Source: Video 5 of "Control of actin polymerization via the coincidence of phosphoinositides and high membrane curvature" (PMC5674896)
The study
The authors examine how membrane phosphoinositide lipids and membrane curvature influence where actin is assembled, using purified components, frog egg extracts and cultured human cells. Part of the work uses human RPE-1 (retinal pigmented epithelial) cells in which OCRL, a PI(4,5)P2 phosphatase mutated in Lowe syndrome, was knocked out by CRISPR.

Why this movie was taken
It compares OCRL-knockout RPE-1 cells given non-targeting control siRNA (left, labelled) with the same knockout cells given siRNA against INPP4A, an enzyme that converts PI(3,4)P2 to PI(3)P (right, labelled). Cells express F-tractin, a fluorescent F-actin probe. It appears in inverted grey, so darker means more signal. Live spinning-disk confocal; each frame is a maximum projection of 4 planes 0.2 µm apart, one frame every 2 s for about 4 min, bleach corrected. No clock is printed. The scale bar has no printed length (10 µm in the matching figure; probably the same here).

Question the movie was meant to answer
Does lowering INPP4A change F-actin structures or their movement in OCRL-knockout cells, and if so, how?

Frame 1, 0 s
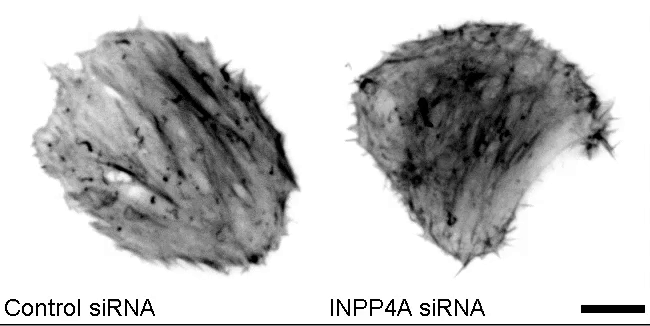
These cells use membrane phosphoinositides to decide where actin assembles. OCRL normally removes the 5-phosphate from PI(4,5)P2 on clathrin-coated vesicles and early endosomes. In other work, cells lacking OCRL retain PI(4,5)P2 there, and N-WASP and Arp2/3 build branched actin that can push vesicles along as comets. INPP4A makes PI(3)P from PI(3,4)P2, so its depletion tests whether this inappropriate assembly also needs PI(3)P, perhaps by helping a curvature-sensing adaptor such as SNX9 recruit the actin machinery.

At the start, the control knockout cell is well spread, with parallel stress fibres crossing its body and short actin spikes at its edge. F-tractin also marks many compact puncta and short, curved, comma-like bodies between the fibres. These are probably actin comets or actin-coated vesicles, but one frame cannot show propulsion, and no membrane marker identifies their cargo.

The INPP4A-depleted cell still builds bundles and edge spikes, along a concave, probably tensed margin as well as elsewhere. Its interior holds a dense mesh with irregular clumps and a few ring-like or hooked structures, and fewer isolated commas stand out. The denser background could hide some, and a single cell per condition cannot separate depletion from cell-to-cell variation.

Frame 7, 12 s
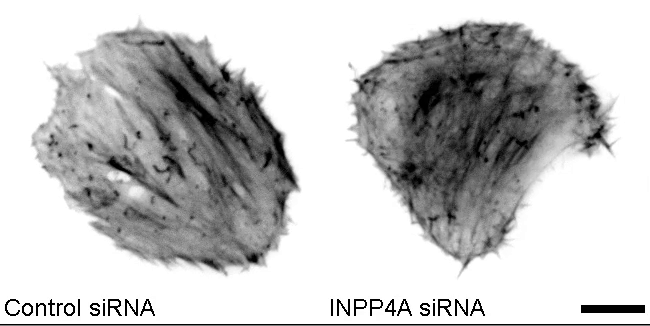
The control knockout cell is propelling small cargoes on growing actin tails, which supports the earlier comet reading. Near its upper margin, a short body lengthens steadily into a nearly straight streak: its leading end advances at roughly 0.4–0.5 µm/s (if the bar is 10 µm) while its rear stays almost in place. That is expected if filaments nucleate at a vesicle surface and the older network is left behind, probably through N-WASP and Arp2/3. Deeper in the cell, two neighbouring puncta grow into curved, forked-looking tails within about 8 s, and nearby hooks thin and fade, so older actin is probably disassembling. Stress fibres and edge spikes barely change, so this is a separate, faster-turning-over actin pool.

The INPP4A-depleted cell also runs a comet. A rod emerges from its interior mesh by 2 s and its leading end advances about 4 µm by 10 s, bending as it goes, so it keeps pace with the control comet at roughly 0.5 µm/s. A punctum beside its path begins to extend at 8 s, and the ring at the cell's corner opens. Depletion has therefore abolished neither nucleation nor propulsion here, though fewer clear comets stand out against its dense mesh.

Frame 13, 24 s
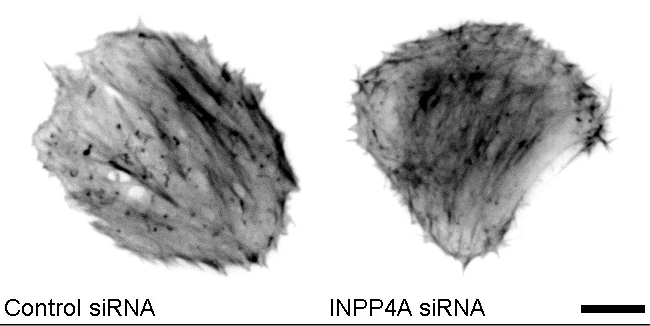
The control knockout cell is turning comets over within seconds. The comet near its upper margin stops advancing, hooks back on itself by 14 s, and its head then creeps back along the margin while the old straight tail fades within about 6 s. Its cargo was probably redirected by the dense bundle or cortex ahead. One of the central pair runs about 2–3 µm, quickest at first, then stalls by about 18–20 s as a dark head; the pair's curved tails thin to wavy remnants. Another comet shrinks to a punctum once its tail is lost, as expected if nucleation slows while disassembly, probably cofilin-assisted, continues. New bodies also ignite, including a dark one near the clear vacuole-like spaces around 18 s, so assembly sites are replaced as others decline.

The INPP4A-depleted cell turns its comet over just as quickly. The rod breaks up from about 12 s, its head persists briefly as a fading punctum, and the body that ignited beside its path moves back the other way before it too is a punctum by 20–22 s. Elongated bodies near the lower tip also disappear, leaving mainly puncta. Its bundles persist, so here too the transient bodies are a separate, faster-turning-over pool.

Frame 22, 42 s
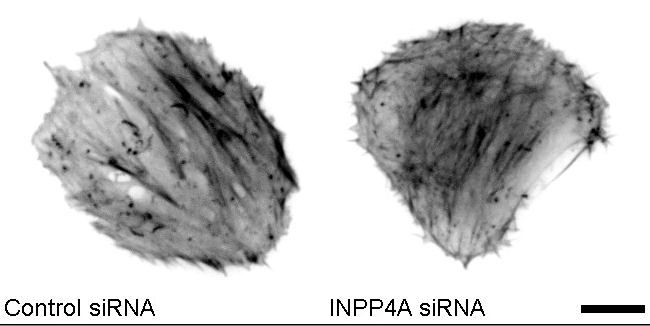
The control knockout cell shows that a comet can steer repeatedly while its motor keeps running. A central punctum at 24 s grows a tail by 28 s, turns at about 30-32 s, climbs toward a thick stress-fibre bundle, then curls back by 42 s. Its head averages about 0.4-0.5 µm/s (if the bar is 10 µm), and the rear of the tail vanishes within about 4-6 s, so front assembly and rear disassembly roughly balance. The bundle is probably an obstacle, although uneven nucleation around the cargo could also bend the path.

Nearby, scattered puncta give way to a compact, branched knot by 32-36 s, then a ring of commas by 40-42 s. Several vesicles may be leaving one site, or patches may be nucleating on one larger endosome. The upper-margin comet regrows a wavy tail, then breaks into puncta.

The INPP4A-depleted cell makes a comparable run with a fainter tail: a thin body appears at the lower ends of its central bundles at about 30 s, bends, turns sharply at 38-40 s and covers roughly 6 µm by 42 s, about 0.5 µm/s. Apart from that, puncta and brief rods predominate, while bundles and edge spikes persist. Propulsion therefore works after depletion; comets seem fewer and their tails paler, though the mesh may hide some.

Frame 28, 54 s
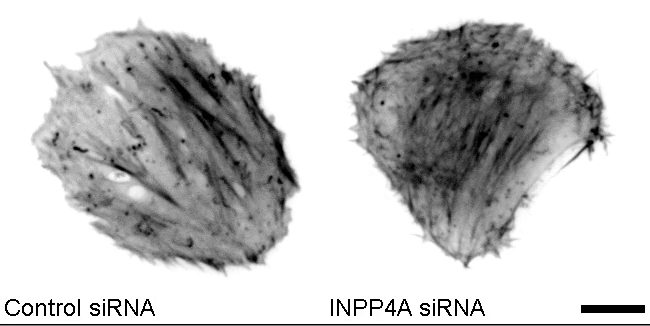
The control knockout cell keeps its comets running by turning them, then starting new ones. The comet that had reached the thick stress-fibre bundle makes a U-turn by 46-48 s, sheds its arched tail, shrinks, and sets off again by 54 s as a short rod. Its cargo probably lost and then rebuilt a polarized actin shell. Near the tip of another bundle, a spot ignites at 48 s and grows a thick tail about 2 µm long by 54 s, so initiation takes only seconds. The ring of commas resolves into a fading pair of parallel tails beside a persistent row of puncta, which favours several neighbouring assembly sites. Deeper, two commas lengthen into long loops by 46 s, then disassemble into a tangle.

The INPP4A-depleted cell also grows a tail at full speed: a rod sprouts from a stress fibre near its concave side at 42 s, is nearly 4 µm long by 46 s (if the bar is 10 µm) with its tip advancing at about 0.5-0.6 µm/s, then bends and fades by 54 s. On the opposite side a punctum begins to lengthen at 52-54 s, and a dark punctum near the upper margin by 52 s shows no tail. Initiation and fast growth both survive depletion here; what differs is how few comets run at once.

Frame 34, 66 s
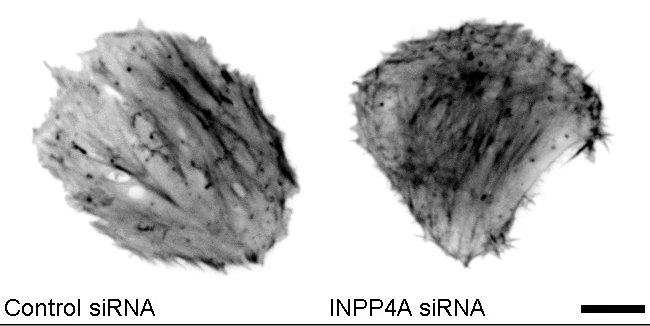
The control knockout cell keeps restarting comets on existing assembly sites, so the sites outlast any one tail. The rod that had just set off below the thick stress-fibre bundle moves away from it, then bends sharply inward at 62-66 s; its head covers about 4 µm in 12 s (if the bar is 10 µm), slightly slower than before, while the arched tail behind thins. The neighbouring row of puncta fuses into a branched tail by 60 s, and one end curls into a dark head by 64-66 s. That fits several small vesicles, or patches on one endosome, growing tails in turn. The knot near the lower edge fades to puncta, then rebuilds as a thick rod by 64 s. The comet at the bundle tip similarly shrinks and re-extends, as expected if cargo lipids keep recruiting the nucleators.

The INPP4A-depleted cell sends one comet across the side away from its concave margin: the body that had begun to lengthen there advances about 4 µm between 54 and 60 s, roughly 0.6 µm/s, behind it a thin, wavy tail that soon fades. Puncta then predominate, including one low in the cell by 66 s. Single comets can thus match control speed, while the control cell runs several, darker ones at the same time.

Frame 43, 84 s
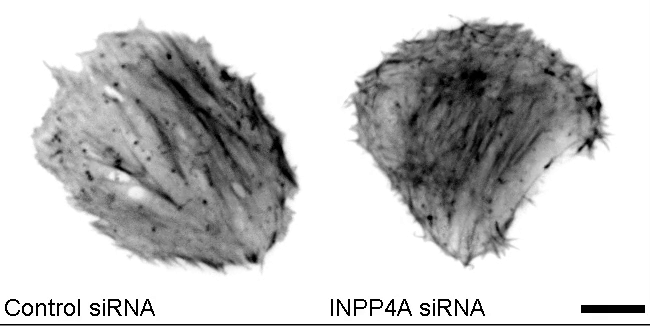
The control knockout cell now dismantles tails faster than it builds them, while many compact assembly sites persist. The arched tail and branched network in its centre thin by 72 s and are largely gone by 76 s, leaving a cluster of puncta; the knot near the lower edge darkens at 68 s, breaks up by 72 s, then nearly vanishes. New comets are brief: a curved body below the thick stress-fibre bundle becomes a rod trailing an arch by 76 s, stalls around 78-80 s and fades by 84 s, while a hook beside a neighbouring fibre curls up by 78 s and also disappears. Nucleation has probably dropped at these sites while disassembly continues, since stress fibres remain.

The INPP4A-depleted cell builds short rods in its interior and lower region at about 72-80 s. It also starts two slower structures: a bar appears on the concave margin at about 78 s and lengthens along it, and a rod rooted near the lower tip grows inward from about 76 s. Their rear ends stay put and dark, so they are probably actin bundles, perhaps formin-built, and not vesicle comets. Actin assembly is therefore active here too; at 84 s the cells look more alike, although the control made more comets over the interval.

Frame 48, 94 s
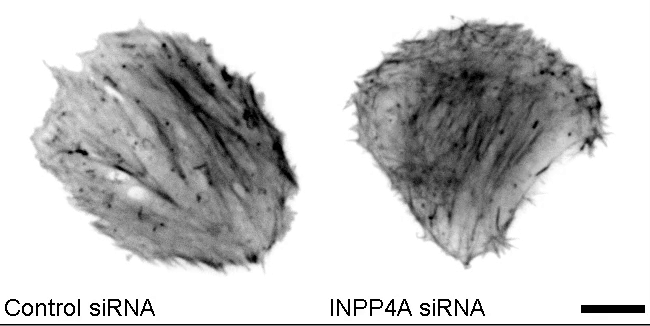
The control knockout cell moves back from dismantling into assembly, so the drop around 84 s was a pause and not exhaustion of its nucleation sites. Beside the vacuole-like spaces, compact puncta intensify by 88 s and become a dark, elongated body with a thin side projection by 92-94 s. Near the lower edge a forked body appears by 92 s and bends, and a short rod forms between central stress fibres. The central row of puncta gives way to faint loops. Neighbouring sites therefore switch on and off out of step, probably as each cargo's lipids and adaptors cross a threshold for activating N-WASP and Arp2/3.

The INPP4A-depleted cell starts a clear rod near its concave side: a punctum appears by 90 s and lengthens to roughly 1 µm by 94 s (if the bar is 10 µm). Meanwhile its two bundles keep growing. The one on the concave margin advances toward the lower tip, and the rod rooted near that tip extends inward, each at only about 0.2 µm/s and without losing its older end. That slow, straight growth sets these bundles apart from comets and shows that another actin pool is assembling. The upper interior clump gradually fades.

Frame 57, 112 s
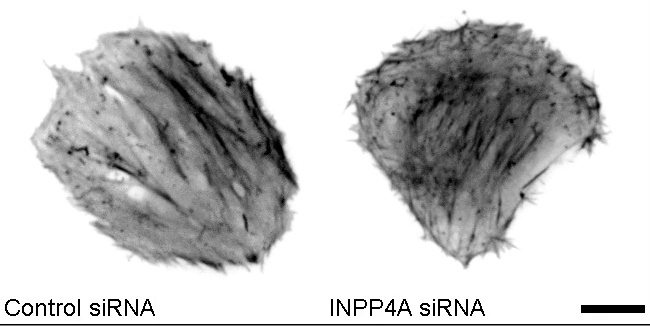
The control knockout cell is reusing some assembly sites while igniting others. Beside the vacuole-like spaces, the elongated body compacts by 100 s, then opens into a zigzag tail by 112 s, so one site can rebuild in a new direction. The rod between the central stress fibres thins to a wavy tail by 100 s and is almost gone by 104 s. Near the upper margin, puncta become a hook at 104 s, then a streak running beside a bundle, which may guide its cargo. Near the lower edge, a punctum at 108 s becomes a rod of roughly 2.5 µm by 112 s (if the bar is 10 µm), about as fast as earlier runs or slightly faster.

The INPP4A-depleted cell extends the rod near its concave side to about 3 µm, slightly slower than control comets at roughly 0.3 µm/s, and its tip hooks at 102-106 s. The rod then dims gradually but is still visible at 112 s, so this tail disassembles more slowly than most control tails. The bundle along the concave margin reaches about 5 µm. A dark spot with radiating spikes forms just ahead of it at the edge, so peripheral protrusions, probably formin- or Ena/VASP-driven, can still assemble.

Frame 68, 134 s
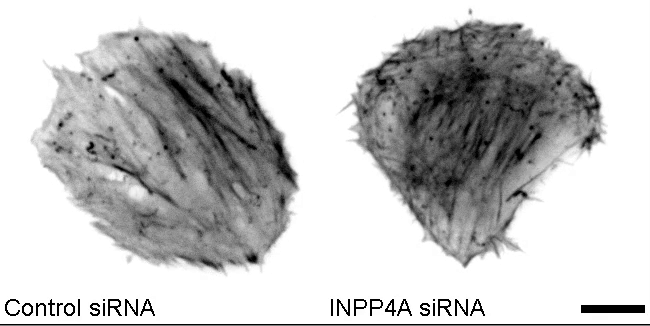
The control knockout cell completes a full comet life cycle. The rod near its lower edge makes a U-turn by 116 s and heads back inward through 124 s at roughly 0.5-0.6 µm/s (if the bar is 10 µm). It then slows, shortens and has faded by 130-134 s. It turns about 4 µm short of the margin, so contact with the edge is not the obvious cause; uneven nucleation around the cargo could steer it. The fading fits nucleation falling while disassembly continues. Beside the vacuole-like spaces, puncta grow into curled tails by 124 s. A dark head emerges at 126 s and runs along the neighbouring stress fibre at a similar speed, while the tangle behind fragments. This fits bundles steering cargo, and several assembly sites clustering there.

The INPP4A-depleted cell builds short curls near its upper left margin around 124-130 s, and a thin, wavy tail crosses its interior from 128 s at roughly 0.5 µm/s. Along the concave margin its slow bundle lengthens past the spiked spot, and by 130-134 s the spot's dense actin has spread onto the bundle as a hooked body. Merging of edge bundles explains that shape better than a comet. Fast runs therefore occur in both cells but are fewer here.

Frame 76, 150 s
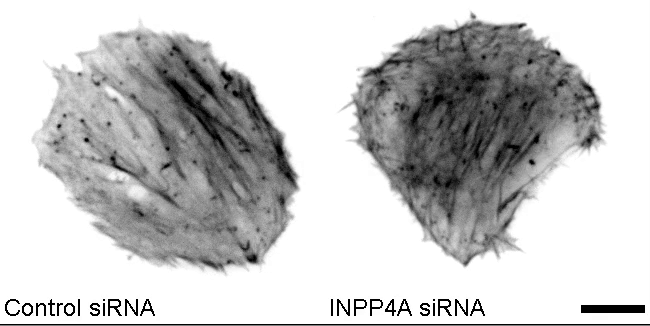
The control knockout cell launches a comet off its stress fibre, so the bundle can guide cargo without holding it. A dark body on the fibre beside the vacuole-like spaces at 136 s, probably the runner noted earlier, swings away by 140 s, bends through an arc by 144 s and moves into the adjacent clearer cytoplasm by 148 s. Its head averages about 0.4-0.5 µm/s (if the bar is 10 µm). The S-shaped tail records this path and is almost gone by 150 s, when the head is a short rod: filaments stay put and disassemble while nucleation continues at the cargo. Nearby, a curled tail collapses to a punctum by 142-144 s, and a hook near the lower edge does the same, so these sites outlast their tails.

The INPP4A-depleted cell slides the dense actin of its hooked edge body inward along the margin bundle, until it meets the older bundle rooted near the lower tip at about 142-146 s. The two now form a stable junction, which fits bundle merging, probably with myosin or retrograde flow pulling, and not a comet. Its interior tail fades early in the interval. A punctum near the concave side, already present by about 138 s, darkens and starts to elongate by 150 s, and a short rod forms nearby.

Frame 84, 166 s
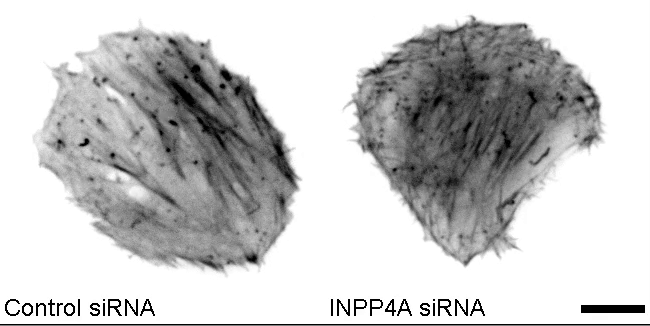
Both cells now carry clear comets, so they differ less than in earlier intervals. In the control knockout cell, the short rod that had left the stress fibre meets a neighbouring fibre, turns at about 152-156 s, and runs along it. A dark oval farther along by 166 s is probably its head; if so, it kept about 0.4 µm/s (if the bar is 10 µm) while the arched tail disassembled behind. A long-stable punctum nearer the edge thickens into a comma by 164 s, so a quiet site can still ignite within seconds. Larger bodies condense near the upper margin, probably as nucleation resumes on several cargoes.

The INPP4A-depleted cell extends the dark punctum near its concave side into a bent body about 3 µm long, still present at 166 s, and hooked bodies stand out in its interior. This comet is unlike its earlier, faster ones: its head advances at only about 0.2 µm/s, yet the tail it leaves keeps its whole length, so disassembly is slow as well. Low cofilin activity or a crowded, stiff cortex near this margin could do both. Residual INPP4A or another PI(3)P source, such as Vps34 (PMC7550850), could sustain its nucleation.

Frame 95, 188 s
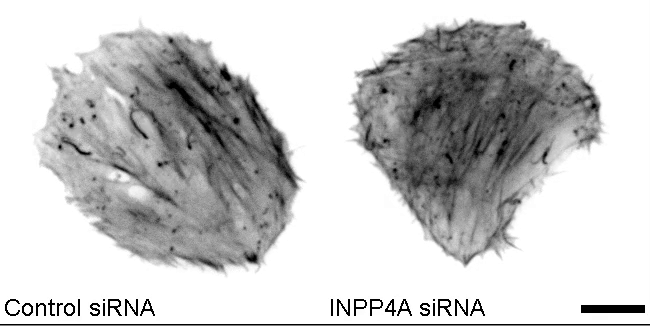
The control knockout cell is in a strong burst of comet motility, and two cargoes reverse course without losing their drive. The dark oval on the central fibre grows a tail by 170 s, runs toward the upper left margin, swings round at 180-184 s and heads back inward by 188 s. Its head averages about 0.5 µm/s (if the bar is 10 µm), while the arched tail thins behind it. The comma near the cell edge stretches edgeward, folds back at 178-180 s about 2 µm inside the margin and returns inward. The cortex might deflect that one; both turns could also reflect uneven nucleation around the cargo. A third site builds a curved body by 174 s, then shrinks to puncta, while the upper-margin bodies break into wavy tails.

The INPP4A-depleted cell's slow comet also turns back. Its head stops at about 170-172 s, compacts into a dark rod that creeps back along its own path by 184 s, then grows a hook toward the concave margin by 188 s. The older arc fades only gradually and is still faintly visible, more than 20 s after it was laid down. A short curved body appears near its upper margin by 188 s. Assembly and propulsion persist, but this comet travels far less than the control pair.

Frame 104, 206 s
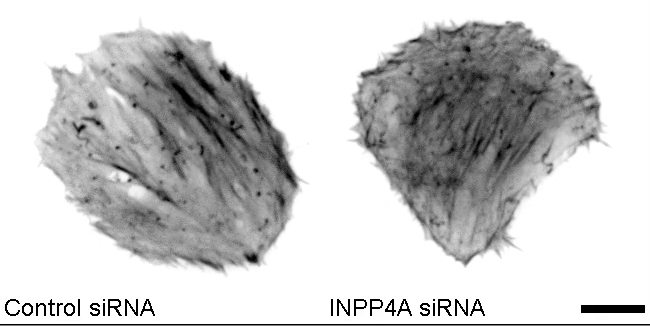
The control knockout cell keeps two comets running through sharp turns, then recruits neighbouring sites. The central comet reaches the end of its loop by 192 s, turns abruptly toward a stress fibre and stalls there by 194-196 s; its looped tail fades almost completely by 204 s. Contact with the fibre probably stops it, though falling nucleation is equally possible. The comet near the cell edge swings away from its bundle at 192 s and zigzags into the punctate cluster. Its folded tail preserves that route before disassembling from the rear. From 196 s, puncta in the cluster become curved rods, so quiet sites again switch on locally, while a hook elsewhere collapses to a punctum. A knot also forms near the upper margin by 204 s.

The INPP4A-depleted cell's slow comet reaches the concave margin. Its head moves about 2 µm net (if the bar is 10 µm), along a zigzag path at roughly 0.15 µm/s, and arrives at the very edge by 202-206 s. The actin it laid down earlier stays behind it as a dark, bent trail, so slow growth is again paired with slow disassembly. Interior puncta come and go without long, dark tails, and the control cell keeps the lead in fast travel, with one cell each.

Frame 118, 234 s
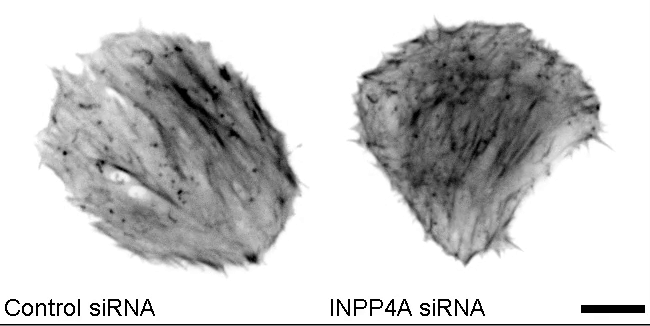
The control knockout cell ignites a large comet on a central stress fibre: a few small puncta at 206 s become a thick dark comma by 210 s. It curls into a C by 216 s, shrinks against the fibre to a punctum by about 224 s and has nearly faded by 232-234 s, so intense nucleation can end without a long run. Another rod reaches the bundle tip beside the vacuole-like spaces by 220 s, hooks round it and compacts, probably because the bundle obstructs its cargo. The upper-margin knot releases a comet: its head runs about 4 µm by 222 s at roughly 0.4 µm/s (if the bar is 10 µm), stops about 3 µm inside the edge, turns as a dark spot at 224 s and drives an arched tail back inward by 234 s. The cluster near the edge loses its tails more slowly, over about 25 s, so disassembly rates vary.

The INPP4A-depleted cell's slow comet stays at the concave margin. Its head darkens and pushes about 1 µm further by 214 s, sits at the very edge, then dims without disappearing. Puncta, short rods and a curl near its upper left margin appear, without a clear long run. This is consistent with INPP4A supporting comet formation more than actin assembly generally, but one cell each cannot establish it.

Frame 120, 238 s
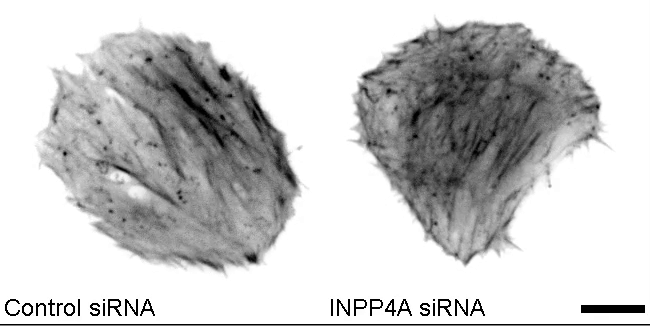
The control knockout cell winds one comet into its own tail. Near the upper margin, the arched tail that was turning inward curls into a small ring by 236 s and is a single compact dark spot by 238 s. The cargo probably circled tightly while older filaments disassembled, leaving an actin-coated site. Beside the vacuole-like spaces, the compact body opens into a fainter loop, and a rod nearer the cell edge breaks into fragments within 2 s. A streak darkens along the cell's outer edge, so assembly rises at one site as it falls at others, while stress fibres hold steady.

The INPP4A-depleted cell reshapes its upper-left curl into a hook with little travel. At its concave margin, a thin thread tipped by a dark bead extends outward from the spot where the slow comet's head had stopped: it is barely visible at 236 s and about 2 µm long by 238 s (if the bar is 10 µm). The shared position suggests the comet's cargo or its actin is involved, perhaps pushing out a narrow membrane protrusion. It appears faster than any comet here, so a filopodium or retraction fibre swinging into the imaged planes is equally possible. The difference in comet number remains suggestive, with one cell each.

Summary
In OCRL-knockout cells, retained PI(4,5)P2 on endocytic membranes probably recruits N-WASP and Arp2/3, building actin tails that push vesicles. F-tractin shows the actin, not the cargo. The control-siRNA cell ran comets throughout: one lengthened by 12 s, others turned and restarted through 24-66 s, long tails were scarce around 84 s and assembly returned by 94 s. A rod near the lower edge made a U-turn by 116 s and faded by 130-134 s, another comet left a stress fibre around 140 s, and several ran and turned through 166-234 s. Heads usually moved at 0.4-0.6 µm/s (if the bar is 10 µm), and tails usually disassembled within seconds while stress fibres persisted. The INPP4A-siRNA cell also ran comets, at similar speed but fewer and with paler tails: at 2-10, 30-42, 42-46, 50-60 and 128-136 s. A rod grew at 90-104 s and faded slowly, and a slow comet (150-206 s) ended at the concave margin. Two slow actin bundles also grew near that margin from about 76-78 s and joined at about 142-146 s.

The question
The movie answers partly. The INPP4A-depleted cell makes fewer comets: directed runs of more than 2 µm are about three- to fivefold rarer per cell area than in the control knockout cell (53 against 14 at the most sensitive setting), and its longest run is about 6 µm against about 13 µm. The speed of individual runs overlaps in the two cells. Bundles and spikes still assemble, so any effect looks selective for how often comets form and how much actin they carry, not for propulsion itself. This fits PI(3)P made by INPP4A acting with PI(4,5)P2 to recruit SNX9 and the actin machinery (PMC7550850), with other PI(3)P sources such as Vps34 allowing some comets. The dense mesh could hide faint comets, but ones as dark as the control's would mostly have been seen. There is one cell per condition, no lipid or cargo marker and no evidence of knockdown, and the cells differ from the start. The contrast is weakest at 150-166 s.

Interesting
1. Assembly sites outlast their tails: puncta in the control cell lose one tail and rebuild another, as beside the vacuole-like spaces at 88-112 s. Cargo lipids may keep nucleators near a threshold, and INPP4A loss may leave fewer sites above it. Confidence is moderate, because nearby vesicles could substitute for one another. Test: image F-tractin with SNX9, N-WASP and an endosome marker, tracking single cargoes.

2. Comets make U-turns well inside the cell, about 4 µm from the edge at 116 s, 2 µm at 178-180 s and 3 µm at 222-224 s. The edge is therefore not clearly the cause; stress fibres may steer some (126-158 s), and uneven nucleation around the cargo could turn others. Test: compare turning near and far from bundles, on micropatterns or after mild ROCK inhibition.

3. The depleted cell's slow comet advanced at only about 0.15-0.2 µm/s, its tail lasted more than 20 s, and a beaded thread grew from its resting place at 236-238 s. Slow growth and slow disassembly together might reflect local actin turnover near the tensed margin, or an effect of INPP4A loss. Confidence is low, from one example, since other comets in the same cell were fast. Test: measure speed and tail lifetime in many cells, with siRNA-resistant active or catalytically dead INPP4A.

